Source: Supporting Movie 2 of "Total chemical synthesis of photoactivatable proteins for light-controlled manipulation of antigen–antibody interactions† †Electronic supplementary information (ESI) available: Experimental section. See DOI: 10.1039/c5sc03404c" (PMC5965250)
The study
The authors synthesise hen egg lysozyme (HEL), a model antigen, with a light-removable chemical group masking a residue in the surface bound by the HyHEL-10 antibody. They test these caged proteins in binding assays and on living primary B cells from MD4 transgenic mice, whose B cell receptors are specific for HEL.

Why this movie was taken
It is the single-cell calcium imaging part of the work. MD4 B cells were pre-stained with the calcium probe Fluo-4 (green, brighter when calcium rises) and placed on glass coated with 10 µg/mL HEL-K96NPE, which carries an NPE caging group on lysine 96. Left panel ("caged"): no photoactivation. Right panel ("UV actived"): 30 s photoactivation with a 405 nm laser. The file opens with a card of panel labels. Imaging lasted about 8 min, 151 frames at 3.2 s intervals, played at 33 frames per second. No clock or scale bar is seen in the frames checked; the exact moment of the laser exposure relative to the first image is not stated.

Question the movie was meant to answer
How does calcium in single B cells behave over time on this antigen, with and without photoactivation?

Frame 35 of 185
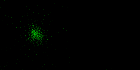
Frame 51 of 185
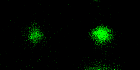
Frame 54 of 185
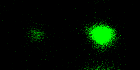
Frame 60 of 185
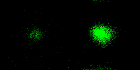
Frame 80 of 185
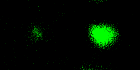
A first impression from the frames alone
The photoactivated panel is blank for about the length of the 405 nm exposure, then all its cells begin to appear. Frames: at frames 35 and 37 the panel lacks not only cells but also the background specks present beside the caged-antigen cell. By frame 43 sparse specks and the edge neighbours appear, at frame 48 the central cell is faint, and at 51 it is bright. If frame 35 is time zero, this dark interval is no longer than about 26 s, similar to the stated 30 s photoactivation. Inference: detection may have been blocked or the field out of focus during or just after uncaging, so the dark start is not a resting-calcium measurement. If the laser ended around frame 43-44, the steep rise followed within roughly 25 s, which would give the missing response latency. Alternatives are cells settling into focus or dye too dim to register.

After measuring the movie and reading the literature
Dark movie start is probably a display cut-off
In the one recording available, the light-activated B cell looks absent for about half a minute most likely because dim signal is shown as black; the paper's own graph of the same cell gives a continuous, slowly rising signal through that time.

What cannot be settled comes first: without raw images or a laser log, neither the display setting nor the laser's timing can be proved. The evidence is one movie with one whole photoactivated cell and two cropped neighbours.

The black start is real. In frames 35-38 the right half has at most two nonzero pixels, while the caged cell on the left is plain. The first reader suggested a blocked detector or lost focus. A shutter should reveal everything together, but the three cells appear at 12.8, 25.6 and 32.0 s after frame 35, and stray pixels are present in the earliest frames. The missing background specks are not peculiar to that interval. They increase slightly later, yet stay 3-8 times rarer than on the left, as expected if the right panel has a higher black cut-off.

Fig. 4B plots one cell across photoactivation. Its features match the right panel best with frame 35 at exactly 0 s, in four of four regions measured. During the black interval the plotted value is about 1.0 at 3-9 s, 1.16 at 25 s and 1.31 at 31 s. Fits in three larger regions place display black at about 1.25-1.46, which predicts darkness at the first four plotted points, as seen. The small core region does not agree: its zero falls from 1.03 to 0.54 as brighter points are added, and the latter predicts a visible cell. Saturation and a growing footprint may explain this, but it means that the fit supports clipping and does not prove it. The plotted mean may also contain camera background, so a value of 1 need not mean a visible cell.

Laser timing stays open. Movie 1 draws its 30 s exposure as ten red frames between ordinary images, and the calcium method says imaging was before and immediately after photoactivation. Yet the BCR method can be read as laser pulses alternating with images. The laser could therefore have been acting between frames 35 and 44, as the reader guessed, without causing the darkness. Any absolute delay is uncertain by about 30 s.

The reader's caution is right: these frames cannot serve as resting calcium, and 'too dim to register', listed as an alternative, is the better cause. The suggested missing latency is largely visible in Fig. 4B, as a slow foot to about 45 s and a peak near 60 s, though the text gives no number. Native HEL cells are also almost invisible at 0 s in Fig. S30. The nearest other paper opened, PMC4702216, concerns B cell calcium in vivo and does not address this. What is left is the staggered onset of three cells, which is too dependent on cut-off and cropping to carry weight.

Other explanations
1. Detector blocked or shuttered (about 4%). For: dark interval about as long as 30 s. Against: 3 of 3 cells appear at different times, stray pixels at 35-37, gradual rise, continuous Fig. 4B.
2. Laser pulses interleaved with images in frames 35-44 (about 35%; concerns timing, compatible with the cut-off). For: the TIRF BCR method gives 0.1 s exposure 'with an interval time of 3 s for photoactivation', 30 s in total, 0 W/cm2 while imaging, which could be read as interleaving; 30 s is about 9 movie intervals; Fig. 4B's arrow marks photoactivation at 0 s without start or end. Against: Movie 1 replaces its laser period with 10 solid-red frames, and the calcium method says imaging was before and 'immediately after'. Absolute latency is therefore uncertain by about 30 s.
3. Defocus, settling or lack of contact as main cause (about 10%). For: Methods name both epifluorescence and TIRFM; footprint grows; the core fit fails. Against: neighbours appear first in the same field, and the plotted trace does not jump.
4. Separate display ranges for the two panels (about 75%, part of the main reading): background specks differ 3-8 fold even late.

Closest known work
PMC5965250 (opened; source): same cell and clock plotted in Fig. 4B. Left over: only that the movie display hides the foot of that curve, and neighbours cross the cut-off at other times.
PMC4702216 (opened at passages): calcium in B cells by an in vivo FRET sensor; it reports sustained signals and cites oscillating ones. Same: B cell calcium dynamics. Differs: no uncaging, and nothing in the passages read bears on this delay or display effect.
PMC8060033 and PMC4737651 (abstracts only, not opened): B cell calcium in vivo; light-controlled calcium entry. Five searches found no other caged-antigen B cell calcium study.

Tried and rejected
Cannot be run: raw data, acquisition metadata, or calcium images before photoactivation. Shutter test by synchrony: 3 of 3 onsets differ. Threshold fit: stable in 3 of 4 ROIs, fails in the core ROI; the n 10 core fit is not relied on. The wider fits also overshoot or undershoot at 1.3-1.5 depending on range (for example 1.1 predicted v 0.4 observed, or -4.5 v 0.4, at 1.31). Background return: small rise on the right, still far below the left. Hidden signal in frames 35-38: not recoverable, pixels are almost all exact zeros.

